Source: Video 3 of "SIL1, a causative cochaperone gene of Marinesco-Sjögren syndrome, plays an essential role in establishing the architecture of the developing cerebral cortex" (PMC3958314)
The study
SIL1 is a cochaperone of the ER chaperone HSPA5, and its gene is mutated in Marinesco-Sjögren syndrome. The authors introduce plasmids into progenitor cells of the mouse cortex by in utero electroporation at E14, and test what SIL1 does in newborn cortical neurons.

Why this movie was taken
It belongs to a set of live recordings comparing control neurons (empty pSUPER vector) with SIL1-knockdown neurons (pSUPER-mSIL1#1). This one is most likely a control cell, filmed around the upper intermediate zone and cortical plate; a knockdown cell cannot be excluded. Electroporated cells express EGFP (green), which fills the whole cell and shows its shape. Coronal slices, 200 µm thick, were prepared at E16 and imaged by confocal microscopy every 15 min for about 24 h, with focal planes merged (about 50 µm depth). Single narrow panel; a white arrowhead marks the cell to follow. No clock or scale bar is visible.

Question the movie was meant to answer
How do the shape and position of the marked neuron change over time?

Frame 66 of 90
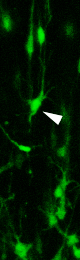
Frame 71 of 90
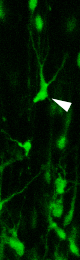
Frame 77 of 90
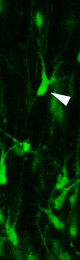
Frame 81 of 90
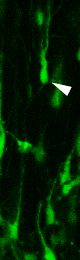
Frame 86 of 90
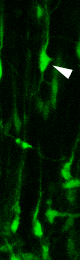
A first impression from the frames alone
Front branching fans out beneath a halted neighbour, suggesting detour around an obstacle. Seen: the neuron that led the climb slows strongly from about frame 62 and creeps for the rest of the movie. The marked neuron's straight process splits into several fine branches below and around that soma (frames 69-77). By about frame 81 a single pia-directed arm dominates and passes it, and the marked soma climbs again. Inference: contact with a halted cell may trigger branching, with climbing resuming once one branch gets by. This gives a local cause for the branched shape that the summary compared with a possible SIL1 effect. Some fine branches could instead be rear processes of the halted cell.

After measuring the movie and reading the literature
Neuron branches, then climbs; obstacle cause not supported
A young cortical neuron sprouts several front branches and later keeps one that passes a slow neighbour, but it was already branching while that neighbour was still moving fast well ahead, and the movie matches the SIL1-knockdown example whose branching the paper already reports.

The causal claim was not put to a decisive test: that needs many scored cells, a second-colour membrane label, or removal of the leading cell. What follows rests on one event in one marked neuron, with five other movies inspected by eye.

Neurons climbing through the cortical plate usually pull the cell body along one leading process. The first reader saw the marked neuron fan out beneath a neighbour that had nearly stopped, then get one arm past it and climb, and proposed a detour.

Most of the scene is real. The neighbour climbs at 10.8 px/frame until frame 59, then creeps. Fine lines spread below it at frames 69-77; the count is clearly above an empty field only at frames 69-70 (3-4 ridges against a mean of 0.26 and a maximum of 2). One line continues the neighbour's rear process and another follows a third neuron's path; about two, plus a thick lower branch, are the marked cell's. A right arm is beside the neighbour by frames 78-79, and the marked soma then rises at 4.9 px/frame.

The proposed cause fails on timing. The marked neuron has side branches at frames 56-58, when the neighbour's soma is 62-75 px ahead and moving fast. While branched it kept climbing, about 3 px/frame (frames 62-72), and it slowed again once its arm had passed. The one other neuron seen passing the neighbour, straight-fronted, was not delayed. In sd4 one neuron grows two long arms and later lets one dominate with no labelled soma ahead.

Some evidence points the other way. The order 'arm passes, soma jumps' fits a detour (1 of 1). At frames 57-59 a branch already runs near the neighbour's rear process, and at 45-46 that neighbour's leading process lies beside the marked cell, so contact with processes is not excluded. Unlabelled cells are invisible. Merged somata at frames 50-62 also leave cell identity uncertain.

The source paper supplies the ordinary account. Fig 9F, lower row, shows this arrangement of cells under pSUPER-SIL1#1, so the movie is very probably Video 6, a knockdown cell, not control Video 3. The text says such cells lose the leading process, become multipolar-like, then regain bipolar form. That SIL1 loss causes it is the authors' inference; control cells in sd3 fork too, and no frequency was given. Several supplements stayed unopened.

Overall: the visible behaviour is largely as described and already reported in kind by the source paper; a halted neighbour as the trigger is not supported, and a role in selecting the surviving arm is possible but unlikely and untested.

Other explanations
Rival 1, halted A triggers the branching (about 7%). For: fan just below A; arm passing A precedes the soma jump by about one frame (1 of 1 event). Against: branches at 56-58 while A moves fast 62-75 px away; B not hindered; M slows again after passing.
Rival 2, A does not trigger branching but biases which arm survives (about 10%). For: a left arm runs beside A at frames 70-73, withdraws by 74-78, and a right arm then dominates. Against: the sd4 cell selects an arm with no labelled soma in front. One event.
Rival 3, contact with other cells' processes or crowding, labelled or not, drives branching (about 10%). For: A's rear process near M's branch at 57-59, A's leading process beside M at 45-46, the clump at 50-62. Against: sd4 branching in a sparsely labelled region. Cannot be settled here.
Rival 4, image merging: much of the fan belongs to A and B in the 50-µm projection. Holds for at least two lines by position; insufficient alone, since M's thick forks are continuous with its process. A related identity exchange in the clump at 50-62 (two merged somata; B leaves upward at 62-63, perhaps with the long straight process seen earlier) is unresolved in one colour (about 8% as the main explanation).

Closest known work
Nearest opened paper: PMC3958314 (the source). Same: very probably the same cell, and the same branched-then-bipolar sequence, attributed to SIL1 loss. Left as new: only the position of the fan relative to A and the order 'arm passes A, soma moves', in one event; too little to claim.
PMC11646887 (opened by keyword; only a Methods passage came back): Slit2 knockdown in radially migrating neurons; nothing on obstacles in that passage.
Not opened, abstracts only: PMC7642122, leading-process branching coordinated with nucleokinesis in interneurons; a different cell type (the attempt to read it came after the calls ran out). PMC4231986, multipolar cells extend and retract processes and return to bipolar form; a different zone.
Six searches returned no title or abstract opening tying branching of radially migrating neurons to a halted neighbour; that absence is weak.

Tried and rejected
Arc counts of processes around M at radii 18, 25 and 35 px: Spearman correlation with gap to A, frames 56 on, 0.38 (p 0.04), 0.52 (p 0.004) and -0.16 (p 0.41). The two inner radii give more processes at larger gap, opposite to the proposal; the outer one is null. I rely on none: the threshold missed the visible fine fan at 69-70 (failed positive control), frames are not independent, and foreign processes intrude. In the same count the 69-78 block had the highest mean at radius 18 (2.0), which is in favour of the reader.
It was replaced by the band profile, which detects the fan at 69-70 but gives only 1-2 ridges at most later frames, within the null maximum of 2; also partly against a strong count claim.
The final soma jump was judged insufficient as proof of a detour, because M also moved fast (4.25 px/frame, frames 36-40) and paused (0.92, 41-56) with A not yet past it for the first part.
Pixel size (about 0.7 µm) was only estimated by eye from the Fig 9F bar, so results stay in pixels.

